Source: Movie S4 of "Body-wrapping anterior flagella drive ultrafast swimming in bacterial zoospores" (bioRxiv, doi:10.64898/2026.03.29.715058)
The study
The authors examine how zoospores of the soil bacterium Actinoplanes missouriensis swim. These are roughly spherical cells about 1 µm across, released from sporangia in water and motile for about an hour. The study uses dark-field tracking, fluorescent labelling of flagella, high-speed imaging and flow chambers.

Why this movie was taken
To view the flagellar filaments directly in a free-swimming cell. The strain lacks chemotaxis gene clusters che-1 and che-2 and its own flagellin gene, and carries a cysteine-substituted flagellin (fliC S260C) labelled with DyLight 488 maleimide. Single greyscale panel: bright signal is fluorescence from labelled flagellar filaments; the cell body has no separate marker. Laser-excited fluorescence at 24°C, about 1,550 frames per second. The printed clock runs from 0.000 to 143.190 ms over 223 frames, about 0.645 ms each (the caption says 0.625 ms). Field 7.8 × 5.9 µm; no scale bar is visible in the first and last frames. No filament or cell is labelled in those frames.

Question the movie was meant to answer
How are the flagellar filaments arranged in a swimming zoospore, and how does their signal change over time as the cell moves?

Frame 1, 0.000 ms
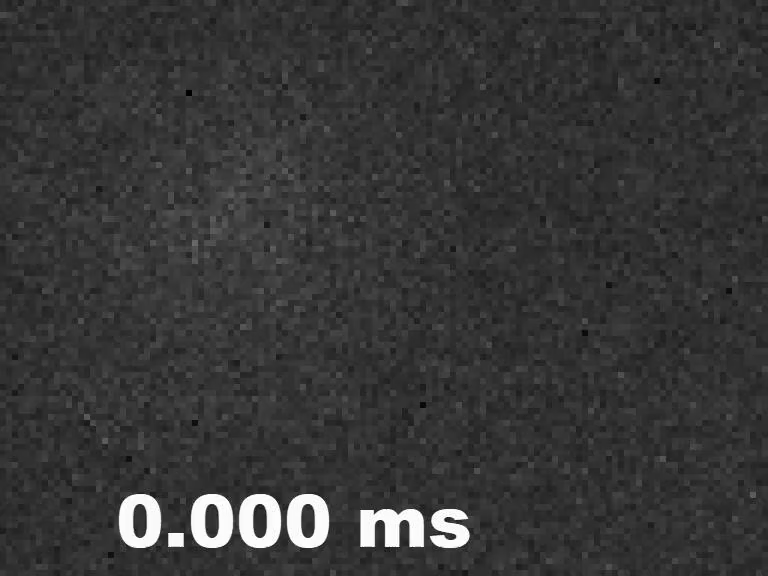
The zoospore is a nearly round cell about 1 µm across that swims by turning flagella. In bacteria generally, ion flow drives a rotary motor in the envelope, a flexible hook passes on the torque, and a stiff helical filament of thousands of flagellin subunits pushes against the water while the body counter-rotates. With so small and round a body, where the filaments attach and whether they bundle should strongly affect how steadily the cell travels. Here each filament is built from flagellin with an added cysteine that binds the dye, so signal reports filament rather than cell body. Loss of both che clusters removes chemotactic control of the motors, so changes in signal are unlikely to reflect chemotactic responses. If the motors turn at tens to hundreds of revolutions per second, as in many bacteria, 0.645 ms sampling should catch several positions per turn.

At the start, no filament is resolved. Only a weak, diffuse patch, a micrometre or two across, rises above the noise in one part of the field. It is probably labelled flagella above or below the focal plane, or smeared by rotation within the exposure; so few photons cannot separate these. Filament number, attachment site and swimming direction remain open.

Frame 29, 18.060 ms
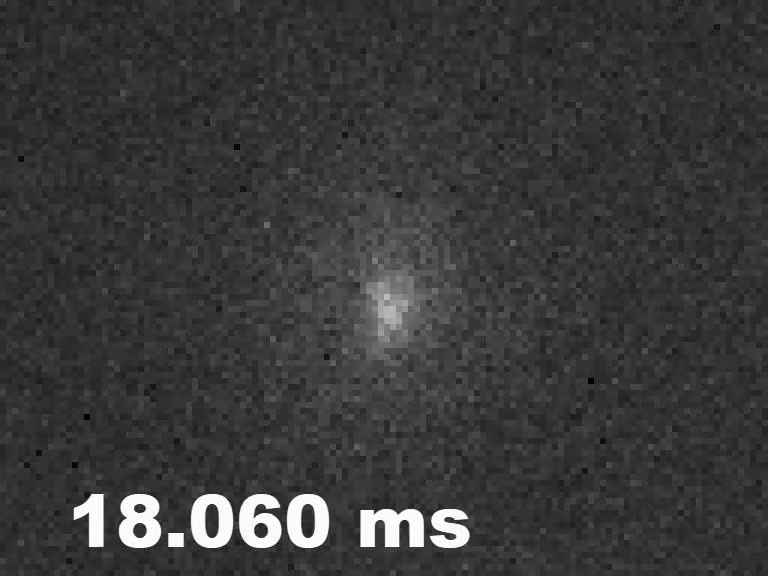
The zoospore is swimming, carrying its labelled flagella nearly 2 µm across the field in 18 ms, or roughly 100 µm/s in projection. Diffusion would move a 1 µm cell only a few tenths of a micrometre in that time, so motor-driven thrust is the likely cause, although fluid drift cannot be excluded from one cell.

The flagellar signal brightens overall but not steadily. It is a narrow streak about 1.3 µm long at 9-10 ms, a brighter, broad patch lying off-centre in its halo near 15 ms, only a faint haze at 16.1 ms, then a short, bright core within 2 ms. Filaments cannot lose and regain flagellin or dye this fast, so they are probably turning in and out of the focal plane, on top of any gradual approach of the cell to focus. Rotating filaments on a turning body would do this by presenting different lengths, angles and depths. A tight bundle, several overlapping filaments or one filament seen nearly end-on could each produce the core, so number and attachment remain unresolved.

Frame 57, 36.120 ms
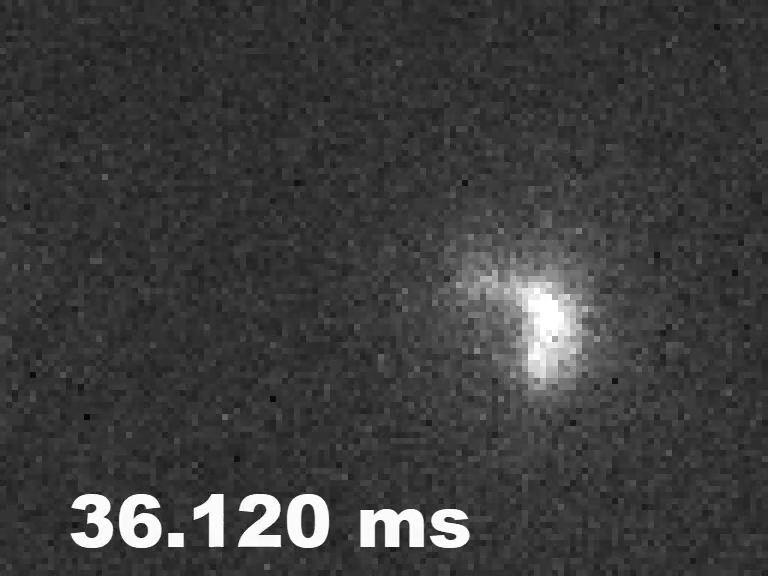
The zoospore keeps swimming, carrying its flagella roughly 1.6 µm further in 18 ms, or about 90 µm/s in projection, close to its earlier pace. The flagellar signal now resolves into parts: two limbs meeting in a V or U at 30 ms, two patches about 1 µm apart at 33 ms, then a bright limb about 1 µm long with a dimmer arm bent away from it. A single compact, straight bundle fits this poorly. Two or more filaments or bundles diverging from a shared region are plausible, but one curved filament passing through focus, perhaps around the unlabelled body, could look similar.

The signal fades and spreads at 23-25 ms and recovers, which rules out bleaching, then dips more weakly near 33 ms. With the fade at 16 ms this makes dim views about 8 ms apart, as expected if the flagella swing through the focal plane roughly 120 times per second, although the shapes are still too blurred to show that the same view returns.

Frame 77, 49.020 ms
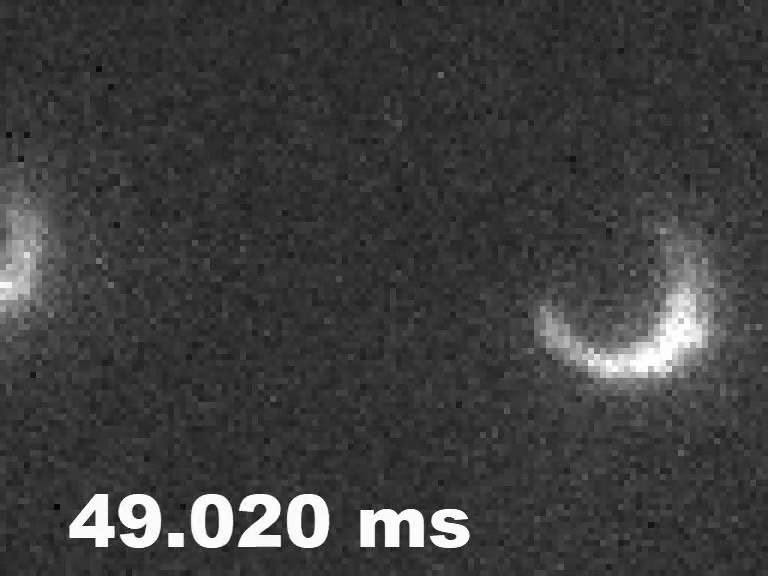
The zoospore keeps turning as it swims, showing its flagella from different angles within 2-3 ms, while its signal advances about 1.1 µm (roughly 85-90 µm/s, approximate because the shape changes). The filaments appear as a straight streak about 1.5 µm long at 38 ms, an arc at 41 ms and a broken ring near 42-43 ms. From 44.5 ms arms spread from a bright part; at 45.8-47.1 ms three or more short arms project in different directions. They draw into a U by 47.7 ms and a sharp crescent about 2.5 µm along its curve by 49 ms.

Several arms at once favour several filaments that part and line up in projection over one simple arc; motion blur or a self-crossing helix remain possible.

The crescent encloses a dark space about 1 µm wide, the size of the unlabelled body. Curved filaments lying close around the cell would look like this face-on and like a streak edge-on. In the study's companion recording with the body visible, such crescents hug the body's rim and streaks cross its face, so the hollow here is probably the body too.

A second labelled source, probably another zoospore, has been entering from the far side since about 43-45 ms.

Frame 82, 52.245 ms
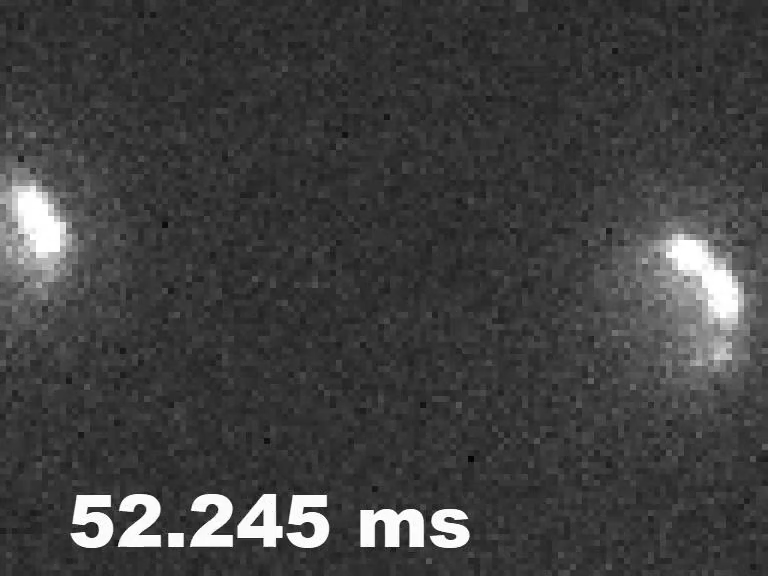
The first zoospore's flagella now turn smoothly enough to follow frame by frame. The crescent keeps its concave side inward while its bright middle swings counterclockwise through about 90° in 3.2 ms. A full in-plane turn at that pace would take about 13 ms, longer than the roughly 8 ms between earlier dim views, so the swing is probably a projection of turning about a tilted axis rather than simple in-plane rotation. Whether the body or the filaments turn cannot be told without a body marker.

The trailing limb fades from its tip while the rest contracts into a brighter curved streak a little over 1 µm long with a haze on its concave side. Probably the curved filaments tilt toward edge-on, overlapping along the line of sight.

The second source likewise changes from an arc to a short, bright streak, so curved flagella are probably not peculiar to one cell. Both sources advance the same way at roughly 75-100 µm/s, which leaves shared fluid drift a real alternative to swimming for part of that speed.

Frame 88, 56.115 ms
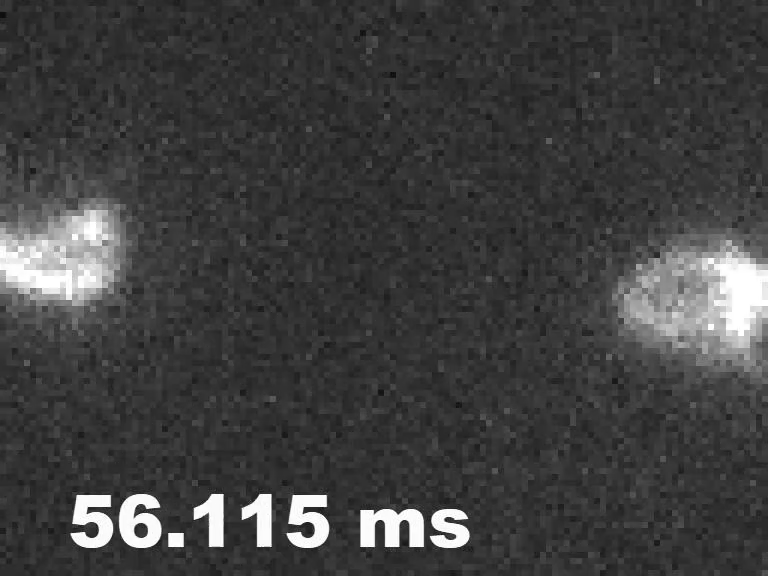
The two zoospores now swing their flagella from a nearly overlapping view into an open one, through similar steps. In the leading cell, the short streak lengthens into a single arc by 53.5 ms, widens from its forward end and forks by 54.8 ms. By 56.1 ms it is a loop about 1 µm across, with a dimmer interior and a bright forward side cut by the field edge. The following cell goes from streak to arc to forked tip about 1 ms later, ending in a two-limbed U.

An arc that opens into limbs fits several curved filaments lying nearly superimposed, then separating to view as the cell turns; they need not actually unbundle. A tilted helical loop rotating from edge-on towards face-on remains possible. The repeat in a second cell strengthens the case for a shared arrangement of curved flagella, although the near-synchrony may be chance.

The leading cell's fork and loop come about 8 ms after its branched views of 46-48 ms, matching the spacing of its earlier dim views and supporting roughly 120 recurrences per second. The shapes differ in detail, so the match is loose.

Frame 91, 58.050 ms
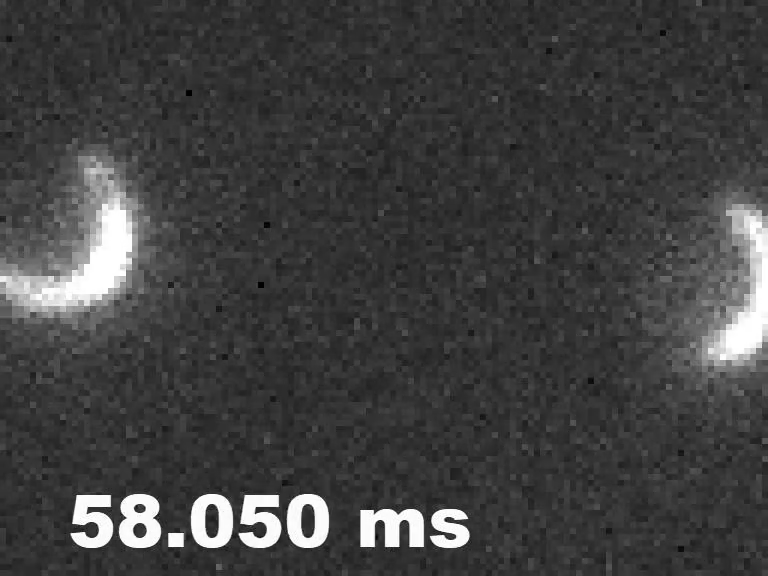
Both zoospores swing their flagella from separated limbs into one sharp crescent. In the leading cell, the loop loses its rear side by 56.8 ms, leaving two dim limbs that fade as the forward side brightens. By 58.1 ms that side is a narrow arc, at least 1.6 µm from tip to tip, with haze in its hollow. The follower's U merges into one thick arc, then lengthens and sharpens. The leader's rear outline retreats about 0.9 µm in 1.9 ms, far faster than the cell travels, so this is a change of view or filament position. Probably the limbs line up or leave focus as the cell turns.

Both crescents bulge forward, the follower's also to one side. If the body fills the roughly 1 µm dark hollow, the filaments curve around its front for now, though the body remains unseen.

The leader's crescent returns 8-9 ms after its last one at 49-50 ms, in step with the fork and loop before it. Different stages coming back after the same interval make a regular cycle of about 120 per second more likely, though the field edge clips this cell.

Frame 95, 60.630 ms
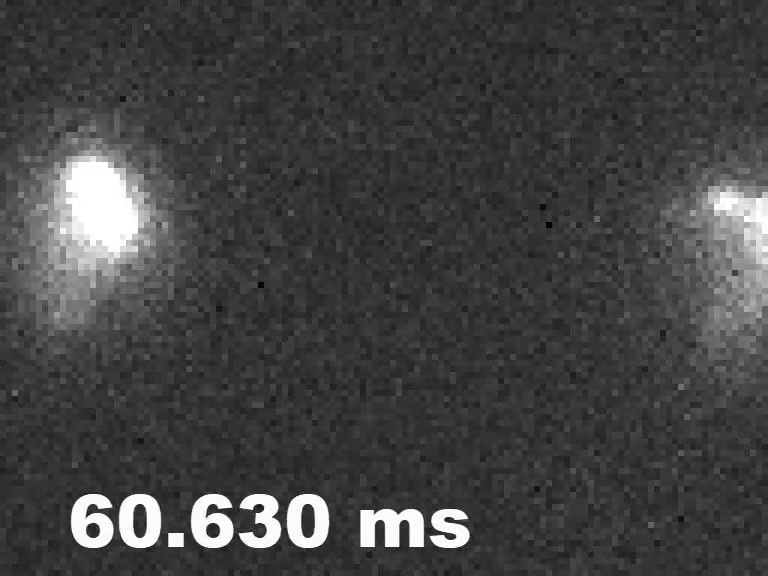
Both zoospores tilt their spread flagella out of the focal plane, probably turning the open arc toward an edge-on or end-on view. In the follower, the crescent stays sharp until 59.3 ms while its brightest stretch shifts counterclockwise along the arc. Over the next 1.3 ms, its trailing limb dims to haze and the rest thickens into a core less than 1 µm long. The limb blurs where it lies rather than being drawn in, which favours tilt over filaments actually gathering, though brief bundling remains possible. The leader first opens into a wider arc, then loses its rear limb into haze; its front is outside the field.

The leader's crescent gave way to a short streak the same way from 49.0 to 52.2 ms, and the follower shortened to a streak near 52 ms too. The sequence therefore recurs after about 8.5-9 ms, or 110-120 times per second, in both cells. That is faster than the in-plane swing of the crescent alone would give, which again points to turning about a tilted axis.

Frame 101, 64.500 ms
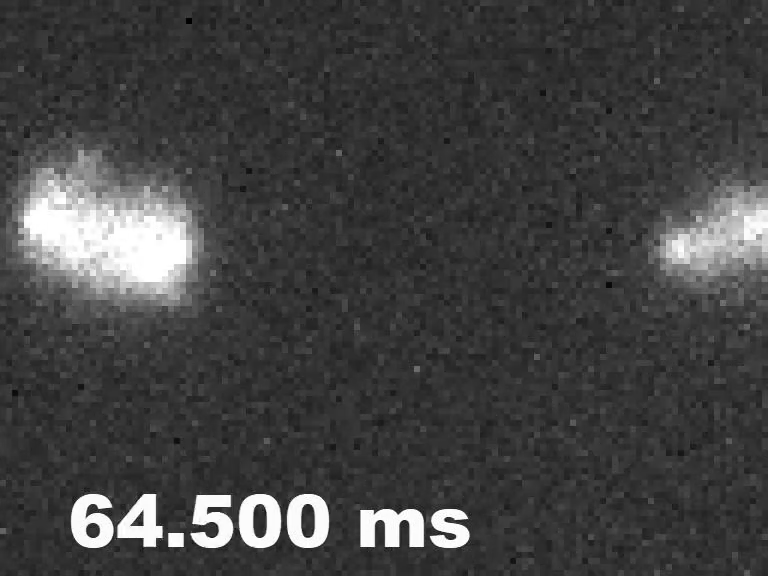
The zoospores swing their flagella back from a nearly edge-on or end-on view into a spread one, as at 52-56 ms. In the follower, the core opens into an arc by 61.9 ms, now bulging to the side of the path rather than forward. A dim forward limb then brightens while a short spur emerges from the rear half at 63.9 ms. By 64.5 ms the filaments form a band about 1.8 µm long and nearly 1 µm wide, bright at both ends. That is too broad for one sharply focused filament, so several diverging filaments are likely, though motion blur remains possible.

The follower's opening starts about 8.5 ms after its last one, supporting a recurrence near 115 per second. It ends in a band rather than the earlier U, so the repeat is inexact; rotation about a tilted or wobbling axis probably fits better than simple in-plane turning. The leader also shows an arc, then a thinner streak, but the field edge hides its front.

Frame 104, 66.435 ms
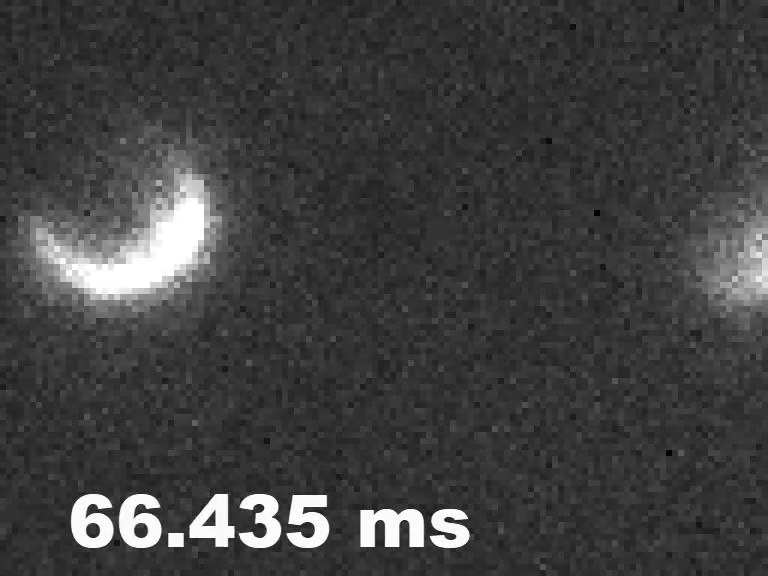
The following zoospore turns its spread flagella into a sharp, open view, completing the band-to-crescent sequence. The broad band clears along one long side by 65.1 ms, leaving a thick U, then thins by 66.4 ms into a crescent about 2.7 µm along its curve around a roughly 1 µm hollow, body-sized again. Probably the filaments come into line or into a shared focal plane; one curved filament or bundle could look similar, but the preceding broad band fits several filaments better. The forward half is thicker and brighter, perhaps where more filaments overlap.

The U and crescent return about 9.0 and 8.4 ms after this cell's last ones, further supporting a recurrence of 110-120 per second. The crescent now bulges sideways as well as forward, and swings only about 20° counterclockwise in 1.3 ms, less than half that rate would give in-plane. Tilted or wobbling rotation therefore fits better. The leader's streak dissolves into haze as it defocuses near the field edge.

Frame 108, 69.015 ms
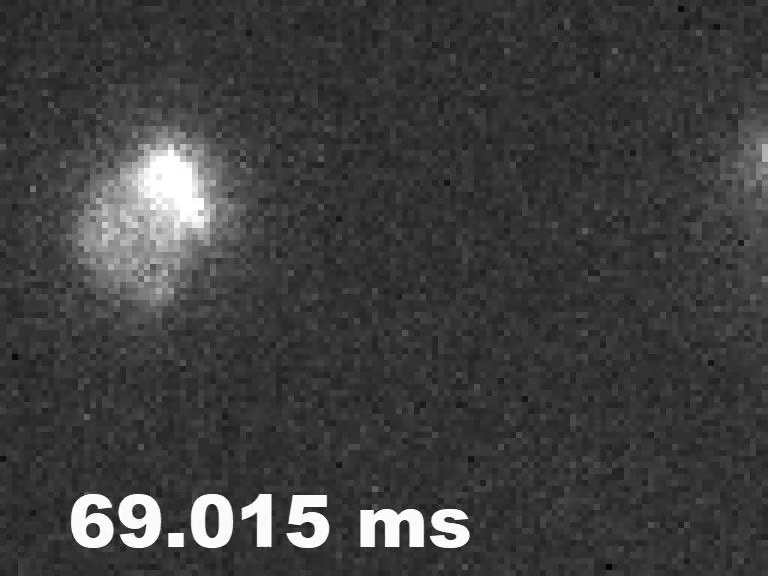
The following zoospore turns its flagella out of the open view again, matching its earlier crescent-to-core change. The crescent bends into two bright limbs by 67.7 ms. The trailing limb then fades where it lies, while the forward limb becomes a thick streak about 1 µm long, backed by broad haze at 69.0 ms. This fits filaments tilting out of focus better than a limb being pulled in.

The core returns about 8.4 ms after this cell's last one, the same interval as the crescent, which strengthens a recurrence near 120 per second. The streak turns counterclockwise by roughly 45-50° between 67.7 and 69.0 ms, near that rate and over twice the swing of the preceding crescent. Such uneven apparent turning again suggests a tilted or wobbling axis.

The haze is just over 1 µm wide and now fills the former hollow. Defocused filaments passing above or below the unseen body could produce it, as could motion blur. The leader has almost left the field.

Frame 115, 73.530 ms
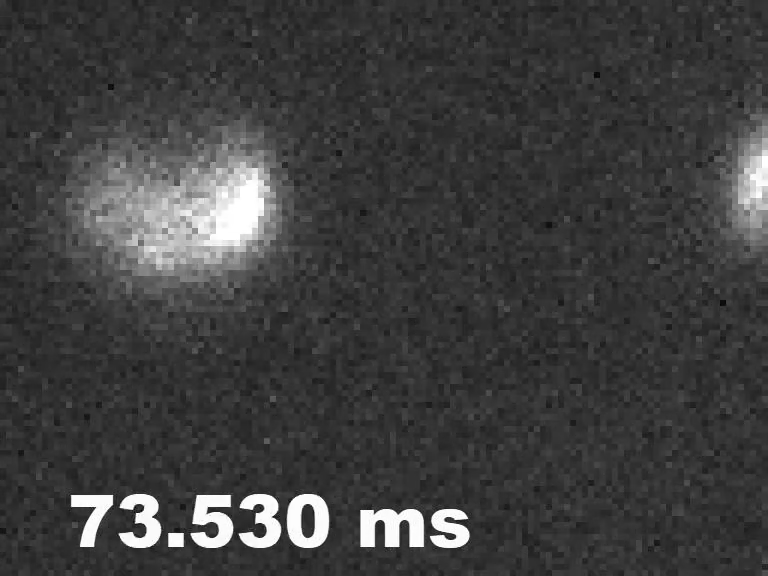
The following zoospore flips its flagellar arc from one side of its path to the other. At 69.7 ms the filaments form a cap. The bright part then shifts counterclockwise along it to the trailing end by 70.3 ms and stays there to 70.9 ms. By 72.2 ms the forward end is bright too, about 1.5 µm away. The trailing end then fades, leaving a U by 73.5 ms that opens the opposite way from the cap.

Brightness passing between opposite ends fits parts of a curved array taking turns in focus or overlap better than one spot circling in-plane. The array could be several filaments or a single helical bundle. The arc reverses in about 3.9 ms, near half of the 8.4 ms recurrence, as expected if it turns about an axis lying roughly along the image plane. The two-ended band and U also return after about 8.4 ms, supporting roughly 120 recurrences per second.

The leader brightens again at the edge, so its earlier near-disappearance was partly defocus or a turned view, not simply departure.

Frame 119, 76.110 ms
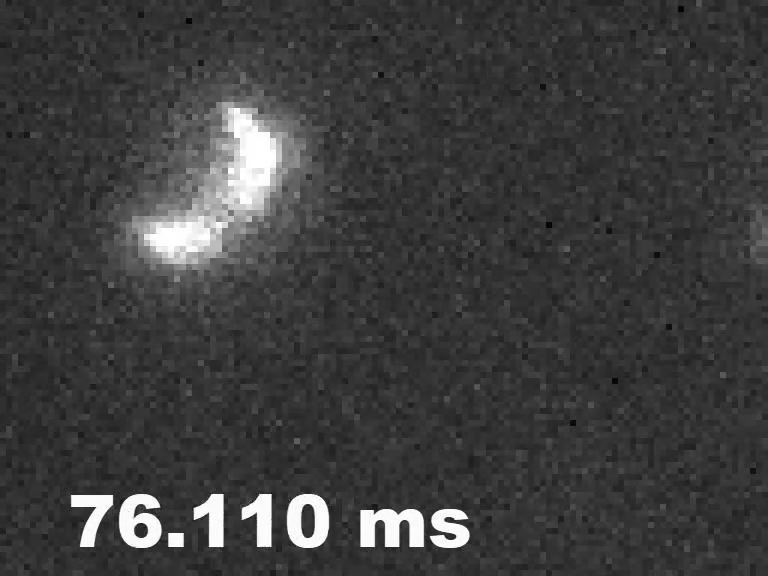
The following zoospore turns its flagella back into focus as a curved array, then shows it as two limbs. The forward spot at 73.5 ms spreads along the arc in both directions. By 75.5 ms it is a crescent about 2.4 µm along its curve, around a dark, body-sized hollow. A kink already present then dims, leaving two bright limbs at 76.1 ms joined by a faint bridge.

U, crescent and paired limbs each return about 8.4 ms after their last appearance. This ordered repeat makes near 120 recurrences per second more convincing, though it cannot say whether body or filaments turn.

The arc's ends barely move from 74.8 to 76.1 ms while its middle fades, which fits tilt through the focal plane better than in-plane turning. Two filaments or bundles meeting near the kink, perhaps at a shared attachment region, are plausible. One helical bundle crossing focus twice could also leave a gap. The leader fades at the field edge.

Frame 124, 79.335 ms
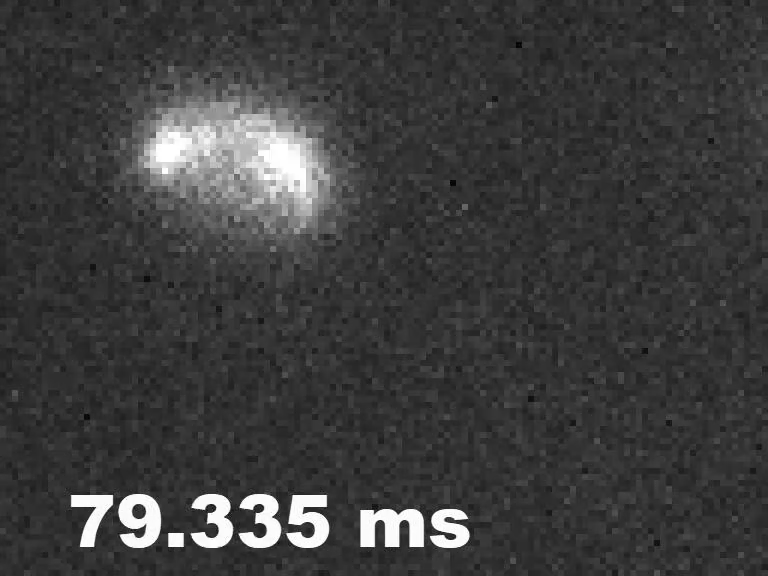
The remaining zoospore turns its flagella through another cycle, from paired limbs through a compact view to a spread one. By 76.8 ms the trailing limb dims to haze while the forward limb contracts to a core about 0.6 µm across, probably by tilting along the line of sight. The core widens into a cap with two dim arms by 78.0 ms, then an arc brightest at its trailing end. The cap returns about 8.4 ms after its last showing, but the two-ended view comes after only 7-7.7 ms, so the repeat still varies by about a frame or two.

The brightest stretch slides rearward about 0.8 µm in 2.6 ms, against the cell's travel, and by 79.3 ms a second bright stretch stands about 1.2 µm ahead. Rearward-passing waves on rotating helical filaments could do this, as could whole-cell rotation changing which parts overlap or lie in focus. Haze under the cap suggests further filaments above or below focus. The leader is now indistinguishable from background.

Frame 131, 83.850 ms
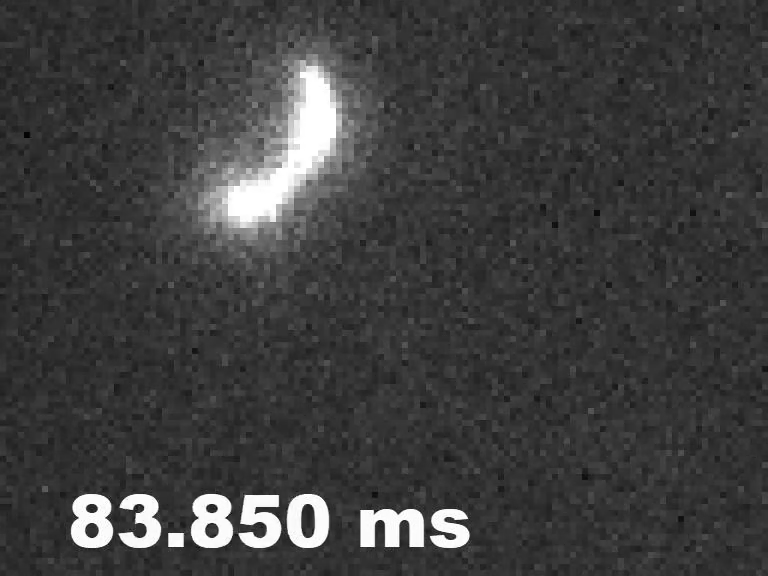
The zoospore carries its curved flagella through another flip and back into sharp focus. From 79.3 to 81.3 ms the trailing end dissolves into haze while the leading end contracts to a short, thick core. From 82.6 ms that core opens into a crescent about 2 µm along its curve, bulging to the opposite side of the path from the 79.3 ms arc. The array has reversed within about 3-4 ms, near half a cycle. The two bulges point roughly 40° and 70° to either side of the heading, so the turning axis probably lies not far from the path itself.

By 83.9 ms the crescent narrows at a kink, as it did about 8.4 ms earlier, reinforcing roughly 120 recurrences per second. Two filaments or bundles meeting there remain plausible, as does one curved bundle. The leading end also outlasted the trailing one in the same half-cycle at 72-73 ms, so the repeat holds in detail.

The leading edge hardly advances here because turning filaments mask the cell's travel; matching crescents 8.4 ms apart show about 0.7 µm of advance. With the core at the leading end and both bulges facing ahead and sideways, the flagella probably curve around the front half of the body.

